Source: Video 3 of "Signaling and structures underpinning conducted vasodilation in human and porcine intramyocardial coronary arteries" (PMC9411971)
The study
The authors isolate small intramyocardial coronary arteries from human and pig hearts, cannulate and pressurise them ex vivo, and test how the vessel wall responds to vasoactive agents and how its cells communicate.

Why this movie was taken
It shows focal drug application to one pig right atrial artery. The artery is held between pipettes at 80 mmHg, with one end closed to luminal flow, and has spontaneous (myogenic) tone. A micropipette delivers a short bolus of bradykinin (1 µM stated for pig arteries) at one end of the segment, the downstream end, while solution is superfused along the outside. Carboxyfluorescein in the pipette reports where the bradykinin goes; it does not report cell activity. Top: transmitted light with fluorescence overlaid in green. Bottom: the same fluorescence alone, in grey. Diameter recordings were made at 1 Hz with a 10x objective; the default field was about 1,440 x 440 µm. No clock or scale bar is printed, and this file's exact scale is uncertain.

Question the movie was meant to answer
Does the artery's diameter change after focal bradykinin, and if so, when and where along its length relative to the dye?

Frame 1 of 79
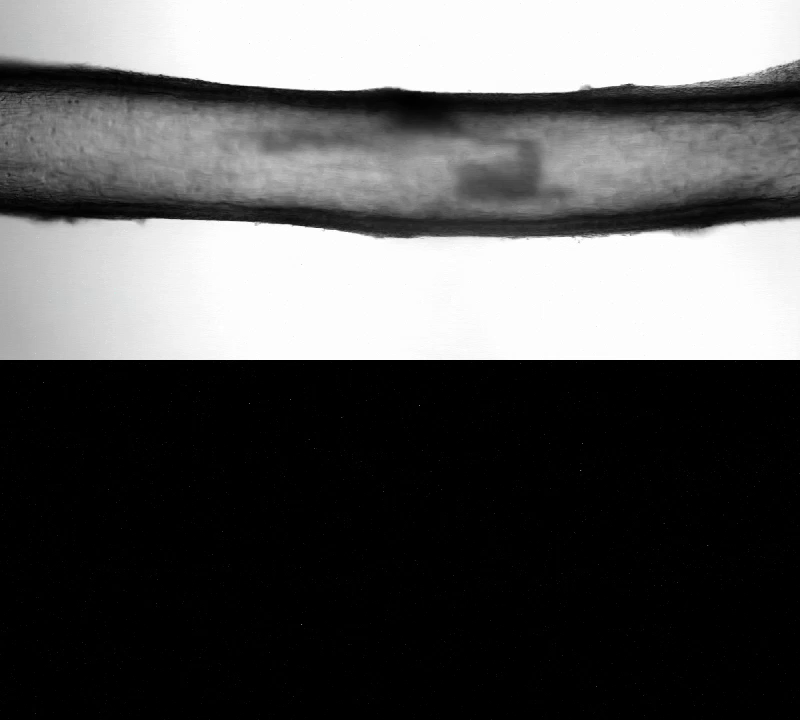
This small pig coronary artery holds 80 mmHg through the contraction of smooth muscle wrapped around its lumen. In myogenic tone, wall stretch depolarises the muscle, calcium enters through voltage-gated channels, and myosin pulls the wall inward. An endothelial layer lines the lumen and opposes that contraction. In coronary arteries generally, bradykinin acts on endothelial B2 receptors, raising calcium, which drives nitric oxide release and opens potassium channels. The resulting hyperpolarisation can pass through gap junctions into the muscle and along the endothelium, relaxing muscle the drug never touched. With one end closed to luminal flow, and superfusion carrying the bolus along the outside, dilation beyond the dye would point to such a conducted signal.

The artery is now at its pre-drug baseline: the fluorescence panel is essentially empty, so no detectable bolus has reached the wall. The wall appears as two dense bands flanking a paler lumen, because light crosses most tissue at the edges. The vessel is open along its length, with gentle, uneven calibre and no focal constriction. Dark patches over the lumen are probably adherent tissue or residual blood, useful as landmarks. One frame cannot show how much tone is present; that comes from the protocol, and any later widening must be measured against this diameter.

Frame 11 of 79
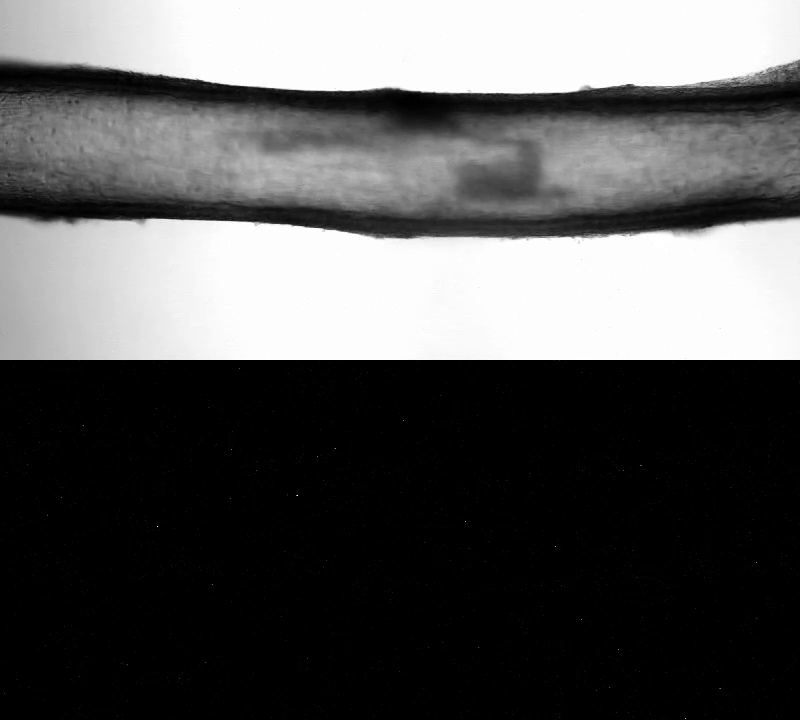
The smooth muscle is holding the artery at a steady calibre: both walls keep the same outline and the lumen the same width along the whole segment across these ten frames, and the dark patches over the lumen have not shifted. No carboxyfluorescein signal rises above scattered noise, so the bradykinin bolus has still not detectably reached the wall.

This shows that active wall tension and the 80 mmHg distending pressure are in balance, with no visible slow drift or rhythmic vasomotion. In some other small arteries, muscle calcium oscillates in synchrony and the diameter cycles; here any such calcium activity is probably unsynchronised between cells or too small to move the wall. The quiet baseline makes spontaneous fluctuation a weaker explanation for any widening that follows the dye, though it is too short to exclude slower cycles.

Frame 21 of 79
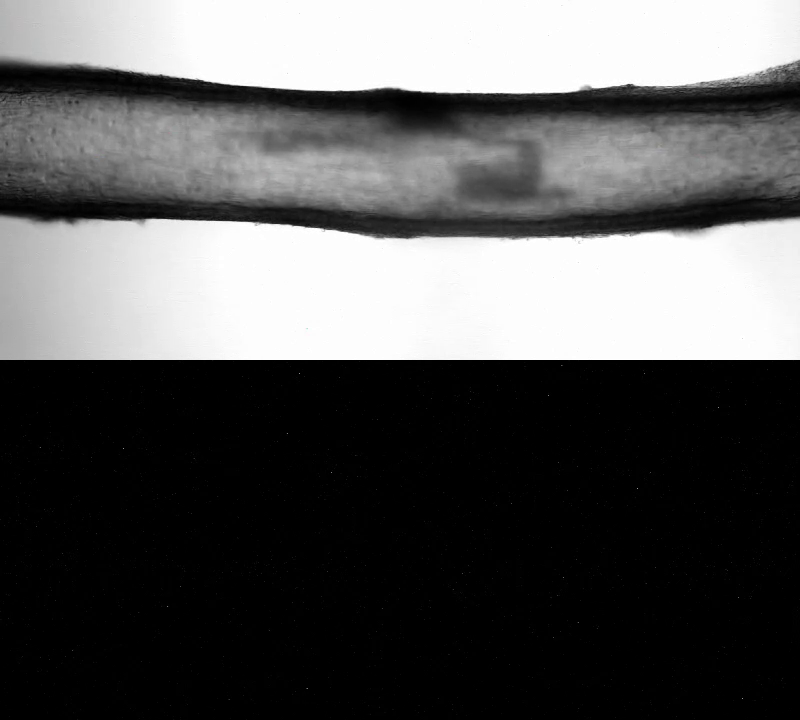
The artery remains in its tonic pre-drug state: both walls and the lumen keep the same outline along the whole segment, the dark landmarks over the lumen stay put, and carboxyfluorescein is still no brighter than scattered noise. Nothing therefore suggests that bradykinin has reached the wall, or that the muscle has begun to relax or contract.

The undisturbed baseline now spans about twenty frames, roughly 20 s if the movie was saved at the 1 Hz recording rate. Over that time the smooth muscle probably sustains its force through steady calcium entry and myosin phosphorylation, without a net shift in either direction. Constant diameter alone cannot prove active tone, since a fully relaxed vessel at fixed pressure would look equally still; only widening after the drug would reveal how much tone was there to lose.

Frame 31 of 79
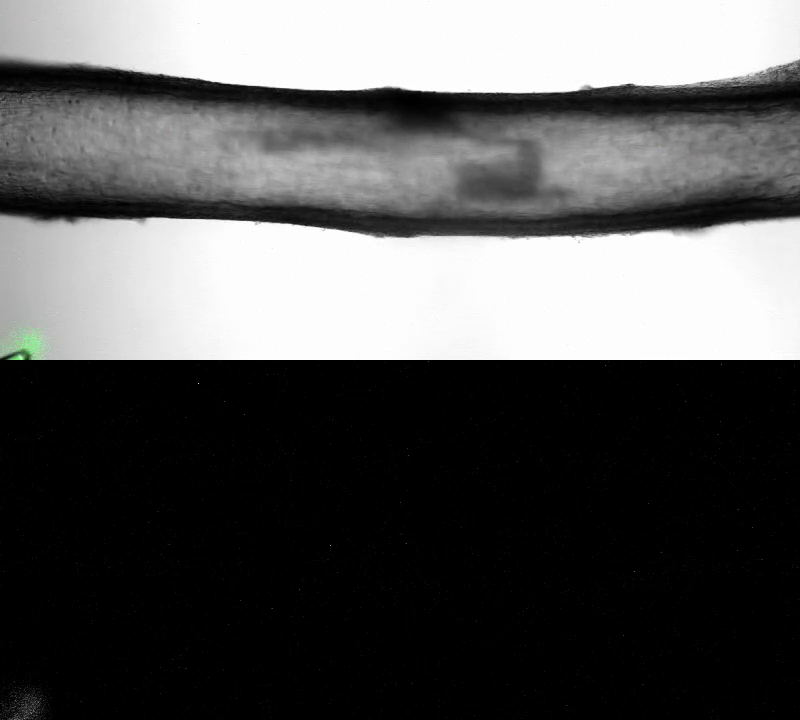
The artery still holds its baseline tone, and bradykinin is now beside it but has not visibly reached it. The micropipette tip enters between frames 29 and 31 near one end of the segment, presumably the downstream end, with a small carboxyfluorescein cloud at its mouth. Clear bath, a little less than one vessel diameter wide, still separates that cloud from the wall, and the artery's calibre is unchanged along its length.

The cloud could be slight leakage during positioning or the start of ejection. Diffusion alone would probably take tens of seconds to cross this gap, so prompt delivery depends on ejection or on moving the tip closer. Bradykinin applied outside must then penetrate adventitia and muscle before reaching endothelial B2 receptors, so some lag after dye contact would be expected. The unchanged diameter also shows no immediate response to the pipette's arrival.

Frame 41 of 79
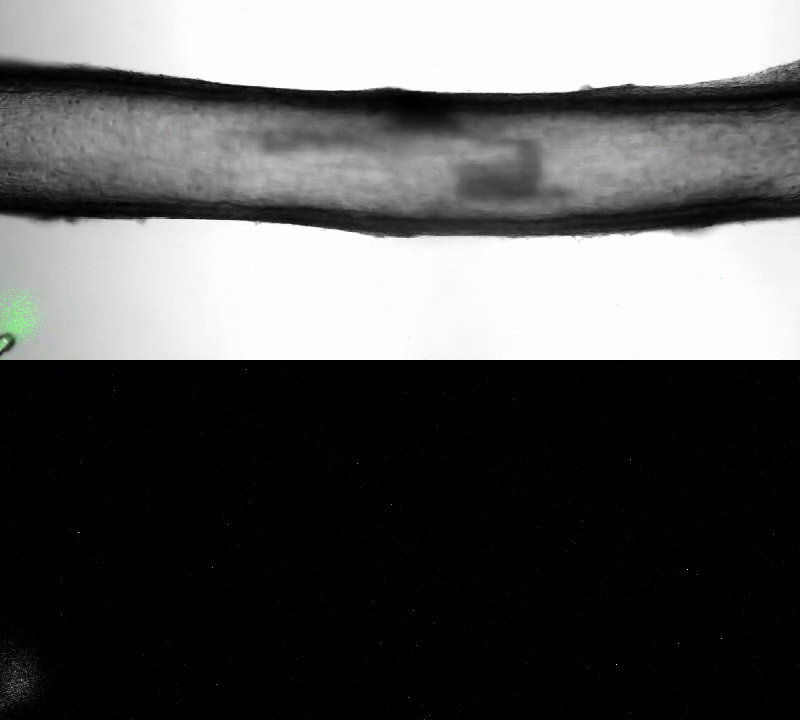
The artery keeps its baseline tone because bradykinin has still not visibly reached it: both walls hold their position along the whole segment, including the stretch nearest the micropipette. The carboxyfluorescein cloud swells briefly around frames 33–34, shrinks by frame 36, and stays compact while the pipette is repositioned. By frame 41 the tip has moved nearer the artery and the cloud points toward the wall, leaving a clear gap of about half a vessel diameter or less. This favours slight leakage during positioning over the main bolus.

The absence of dilation matters because the dye's visible edge may not be the drug's edge. In isolated pig coronary arteries, bradykinin relaxes muscle at nanomolar concentrations, so a fraction of the 1 µM solution too dilute to see could still activate B2 receptors. The unchanged diameter suggests that any such leak has not yet reached the endothelium at an effective dose.

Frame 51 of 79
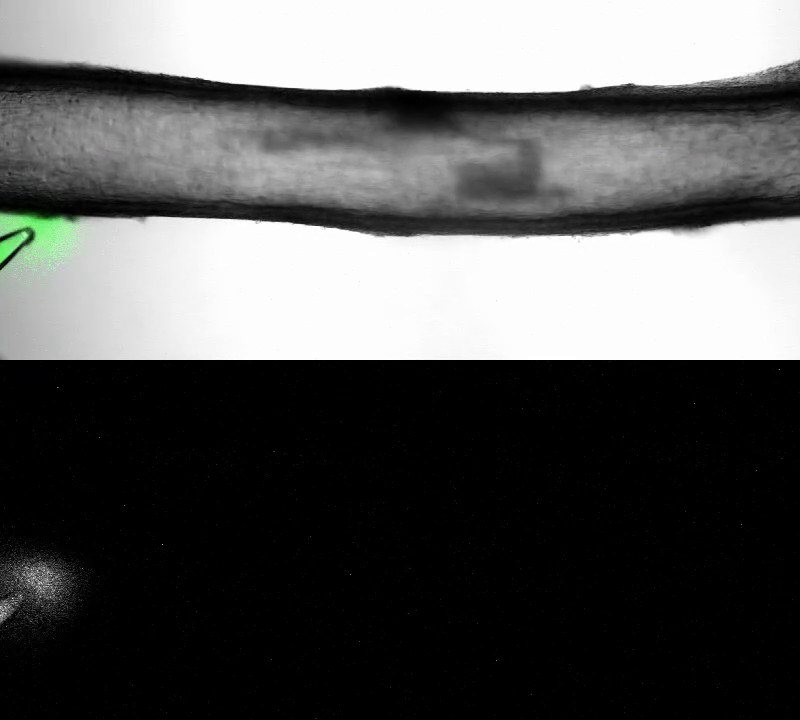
The artery now has bradykinin solution at its outer surface, but its smooth muscle has not visibly let go of tone. The pipette has left view by frame 43; dye shows again at the edge of the field from frame 45, and the tip reappears at frame 48 and reaches its place beside the wall at frame 50. The carboxyfluorescein cloud first touches the adventitia at about frame 49 and keeps growing, so that by frame 51 it lies along a short stretch at this end of the segment. The outer walls and lumen keep their baseline width both there and farther along.

Contact is therefore only about two frames old, probably too recent for bradykinin to cross the muscle layer, activate endothelial B2 receptors and relax the muscle. Faint signal overlaps the wall edge, but in projection this could be dye above or below the vessel, so it does not prove penetration. The earlier leak faded within about two frames of the pipette's withdrawal, consistent with superfusion clearing dye. The rest of the segment remains dye-free, so widening there could test for conducted dilation.

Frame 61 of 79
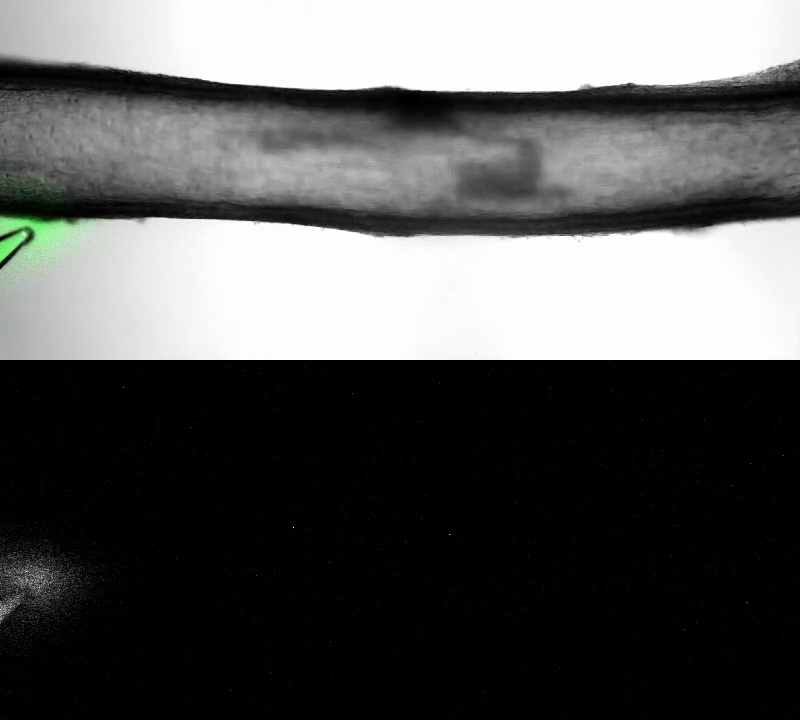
The artery has had bradykinin solution against its wall for about twelve frames, and only now may the muscle nearest the pipette be starting to yield. Beside the pipette, the near wall has edged outward by frame 61, widening the vessel there by roughly 1–2%; at mid-segment and farther along the diameter is still at baseline. A change this small and recent could still be local wall movement, so its persistence matters.

Carboxyfluorescein spreads along the adventitia to a maximum at about frame 56, then thins and shrinks back toward the pipette by frame 61. Ejection has probably weakened while superfusion carries solution away. Signal also lies over the near wall and the lumen's edge, but it may be above or below the vessel, so entry into the wall remains unproven.

Twelve frames is perhaps 12 s at 1 Hz. A peptide this size would probably need several seconds or more to diffuse through adventitia and muscle, and wall peptidases may degrade some of it. Once endothelial B2 receptors respond, muscle must still lower its calcium and dephosphorylate myosin before yielding to pressure, so a delay of this order is plausible.

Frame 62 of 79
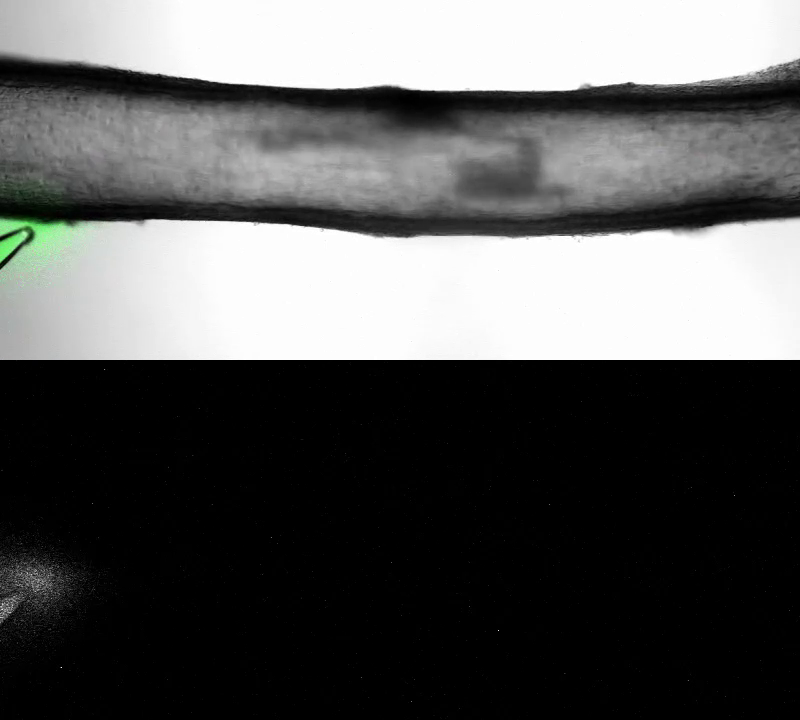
The artery is dilating here: smooth muscle near the bradykinin source is releasing tone and yielding to the 80 mmHg inside. Beside the pipette, the two walls and their surface texture step apart, the near wall closing on a pipette tip that has not moved. This opposite motion argues against drift of the whole vessel. Diameter there is now about 3–4% above baseline, continuing the slight widening of the previous frame. The gain falls with distance, but mid-segment and the far end have already gained roughly 1%, small yet above the baseline scatter.

Onset therefore comes about eleven or twelve frames after dye first met the adventitia, while the dye cloud itself barely changes. That lag fits peptide penetration followed by endothelial B2 signalling and muscle relaxation. The wall opposite the dye moves too, perhaps because hyperpolarisation spreads around the circumference, although unseen drug or passive mechanics could also explain it. Dilation that is largest at the dye and already faint beyond it fits a signal starting locally and spreading along the artery, but one frame of such small remote movement cannot establish conduction.

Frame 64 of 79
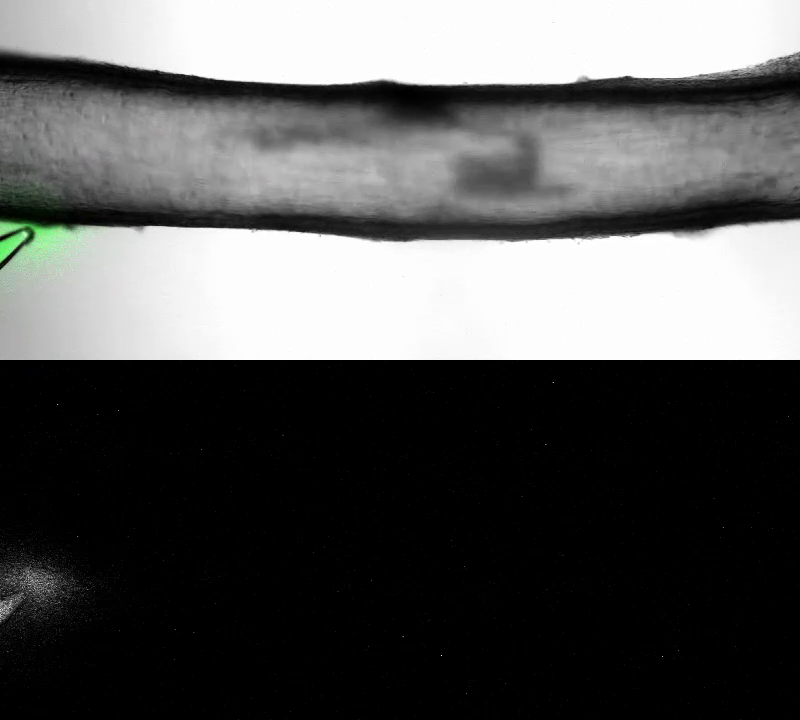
The artery is now dilating along its whole visible length, so smooth muscle far from the bradykinin is giving up tone as well. Over two frames both walls move outward together, at the dye, at mid-segment and toward the far end, adding roughly 6–7% to the diameter in each place. The earlier widening was therefore real. The wall beside the pipette led by only about one to two frames and is still slightly ahead, roughly 8–9% above baseline against 7–8% elsewhere.

Carboxyfluorescein stays confined to the pipette end and shrinks slightly. Diffusion could not cover this distance so fast, and bradykinin at the downstream end should be swept away from the segment. The best explanation is conducted dilation: endothelial hyperpolarisation probably spreads through gap junctions along the lining and into the muscle, closing voltage-gated calcium channels so that 80 mmHg stretches the wall. In rat arterioles, focal agonist at the downstream end causes remote dilation through such electrical coupling (PMC5215486). With one end closed, flow-induced dilation is unlikely. A pressure rise should widen all regions together, so the brief lead at the dye counts against it without excluding it. Drug too dilute to see remains possible, and the movie cannot show membrane voltage.

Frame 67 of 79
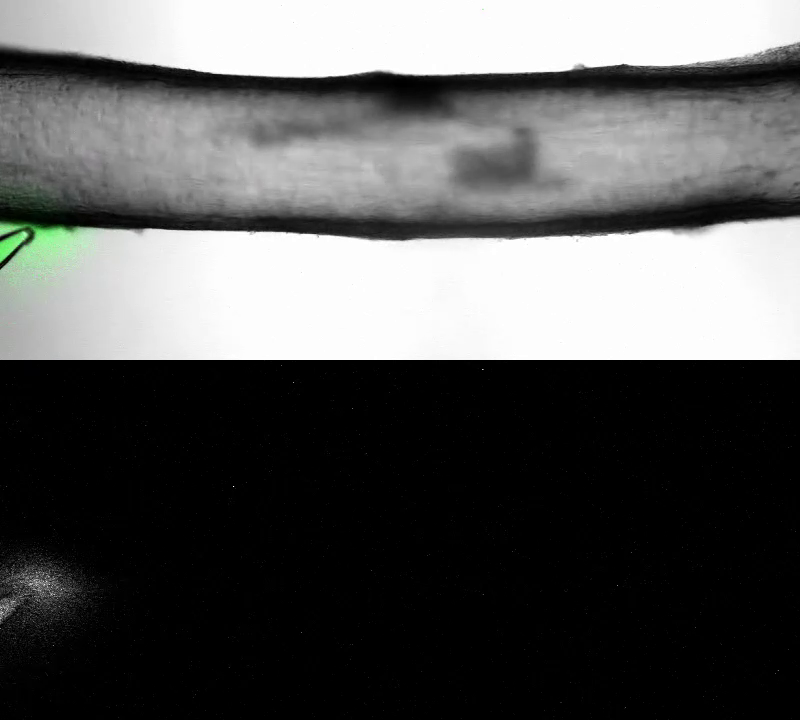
The artery keeps dilating along its whole visible length as smooth muscle loses more tone. Outer diameter grows by roughly 5–7% in three frames, slightly more at mid-segment and toward the far end than beside the pipette, so the remote wall has caught up and all regions are now about 13–14% above baseline. The vessel still widens with each frame, but the steps are already getting smaller. Muscle calcium is probably still falling and myosin cross-bridges are still detaching under the 80 mmHg load.

The wall opposite the pipette now makes most of the movement, while the near wall moves out a little beside the dye and begins to draw back toward the far end. The landmarks over the lumen move the same way as the opposite wall, by well over half as much, so the vessel widens while its axis shifts sideways. Relaxation slightly lengthening and bowing the tethered segment could cause that shift.

Carboxyfluorescein remains confined to the pipette end. Similar widening far beyond it strengthens the case for conducted dilation with little decay, possibly carried by coupled endothelium, though a saturated muscle response would also look uniform, and a pressure rise is not fully excluded.

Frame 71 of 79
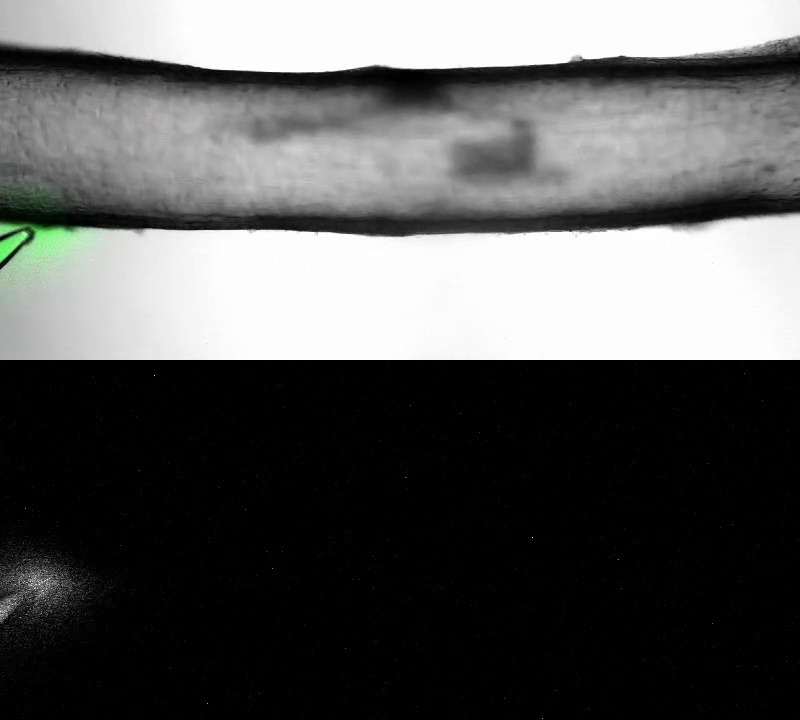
The artery is still widening, but more slowly, so its smooth muscle has probably already given up much of the tone this signal can remove. Outer diameter gains only about 2–3% over four frames, compared with roughly 5–7% over the previous three. The gain is shared along the visible length, with no obvious peak at the dye. As muscle force falls, stretched elastin and collagen carry more of the 80 mmHg load, which could slow the expansion. The movie has no passive diameter to show whether tone is fully lost.

At mid-segment and toward the far end, the wall on the pipette side now follows the opposite wall and the lumen landmarks sideways, so much of this motion is displacement. The fixed pipette tip argues against image drift, and bowing of the tethered, relaxing vessel fits better.

Carboxyfluorescein remains at the pipette end, nearly unchanged. The slowing therefore does not track visible dye loss, and the remote wall still dilates without detectable dye.

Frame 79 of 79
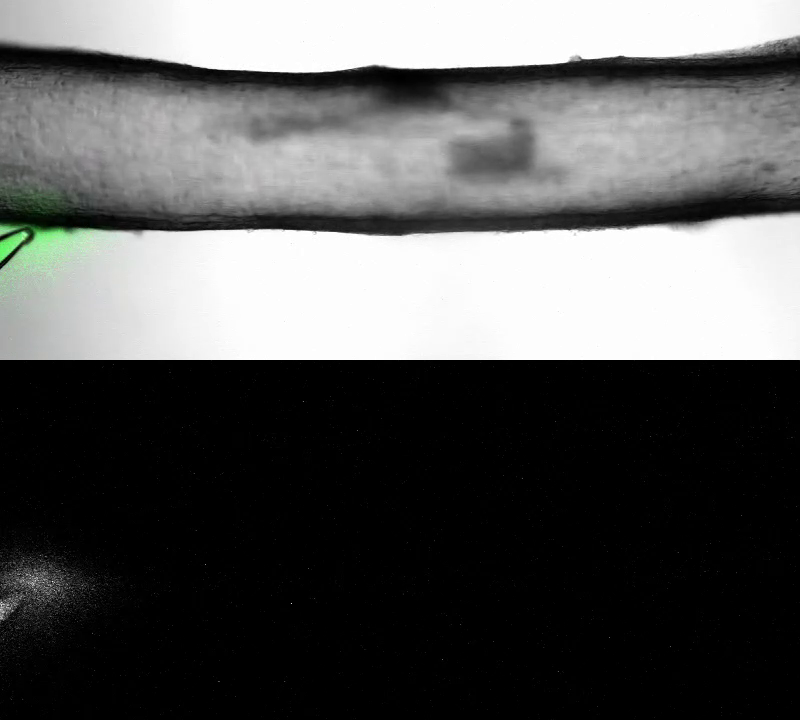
The artery has nearly settled at its dilated diameter, but its two ends no longer behave quite alike. From frame 71 to 79 the wall nearest the bradykinin keeps widening slowly, by a further 1–2% of baseline, while mid-segment and the far end stop growing at about frame 72 and then narrow by a little under 1%. These changes are small but build smoothly and exceed the baseline scatter. The artery ends roughly 15–18% above its starting diameter, largest beside the dye. Smooth muscle force and wall elasticity have probably come close to balance with 80 mmHg at a lower level of tone; without a passive diameter this could be complete or partial relaxation.

Carboxyfluorescein persists at the pipette end, fluctuating modestly, so continued B2 receptor stimulation could sustain or add to the local response, for example through nitric oxide as well as hyperpolarisation. The remote wall stays dilated without detectable dye, which fits hyperpolarisation maintained through coupled endothelium and muscle; its slight narrowing may mean the conducted signal is starting to wane or myogenic tone is pushing back, though a tilt or focus shift could contribute.

The movie therefore answers its question: dilation begins beside the dye about eleven or twelve frames after contact and spreads far beyond it within about two more. Conduction remains the best explanation, though invisible drug or a pressure change is not excluded.

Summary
Myogenic smooth muscle holds this pig coronary artery partly constricted against 80 mmHg. Its endothelium can oppose that contraction when bradykinin activates B2 receptors. Times assume the movie was saved at 1 Hz, about 1 s per frame. The artery kept a steady diameter through frame 60. The micropipette entered by frame 31, leaked slightly without visible effect, left view by frame 43, and returned at frame 48. Carboxyfluorescein met the adventitia at about frame 49. The wall near the pipette began widening at about frame 61, mid-segment and the far end followed at about frames 62–63, and by frame 64 the whole visible segment was dilating. Expansion was fastest at about frames 63–65, slowed by frame 71 and nearly levelled off by frame 79, about 15–18% above baseline. Bradykinin probably entered the wall and hyperpolarised the endothelium, and current spread through gap junctions, lowering muscle calcium far from the drug. Pressure then stretched the relaxing wall until elastic fibres and remaining tone nearly balanced it. Voltage and calcium were not imaged.

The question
Yes, the artery dilates. The movie clearly answers when and where, within the field and at frame resolution. Frames 1–60 show stable diameter despite about eleven frames of dye contact. Frame 61 shows the first small widening, roughly 1–2%, only beside the pipette. Frame 62 shows about 3–4% there and roughly 1% at mid-segment and the far end, and frame 64 shows 7–9% everywhere. The total gain is similar along the segment, while detectable dye stays at the pipette end. After frame 72 the wall near the dye still widens slightly while the remote wall narrows by a little under 1%. The mechanism is only partly answered: conducted dilation fits best, and the brief lead at the dye counts against a pressure rise, but neither that nor undetected bradykinin is excluded. No full recovery or passive diameter is shown, so duration and the fraction of tone lost remain unknown.

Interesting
First, dilation follows dye contact by about eleven or twelve frames, then spreads within about two along several vessel diameters. Penetration or a threshold in the endothelial response may set the delay, rather than conduction. I am confident of the lag, much less of its cause. Luminal versus outside bradykinin, with endothelial calcium imaging, would separate these.

Second, remote dilation roughly equals local dilation at first, then the two part slightly, with the dye end still widening as the remote wall eases back. Strong endothelial coupling or regenerative hyperpolarisation could sustain the remote response, but a saturated muscle response would hide decay; the late difference may reflect continued local stimulation, or only a tilt of the vessel. Confidence is moderate for the near-equality and low for the cause of the difference. Longer segments, lower doses, longer recordings, passive diameter in calcium-free solution, and local endothelial damage or gap-junction block would test this, with pressure logged throughout.

Third, the artery bows sideways away from the pipette, most strongly at the far end, and landmarks on the opposite wall slide toward the pipette end by up to just under a tenth of a diameter. Relaxing muscle may also release axial or torsional tension. The movement is clear, but the cause is a guess, since the mounting could produce it. Tracking surface beads while measuring axial force would test it.

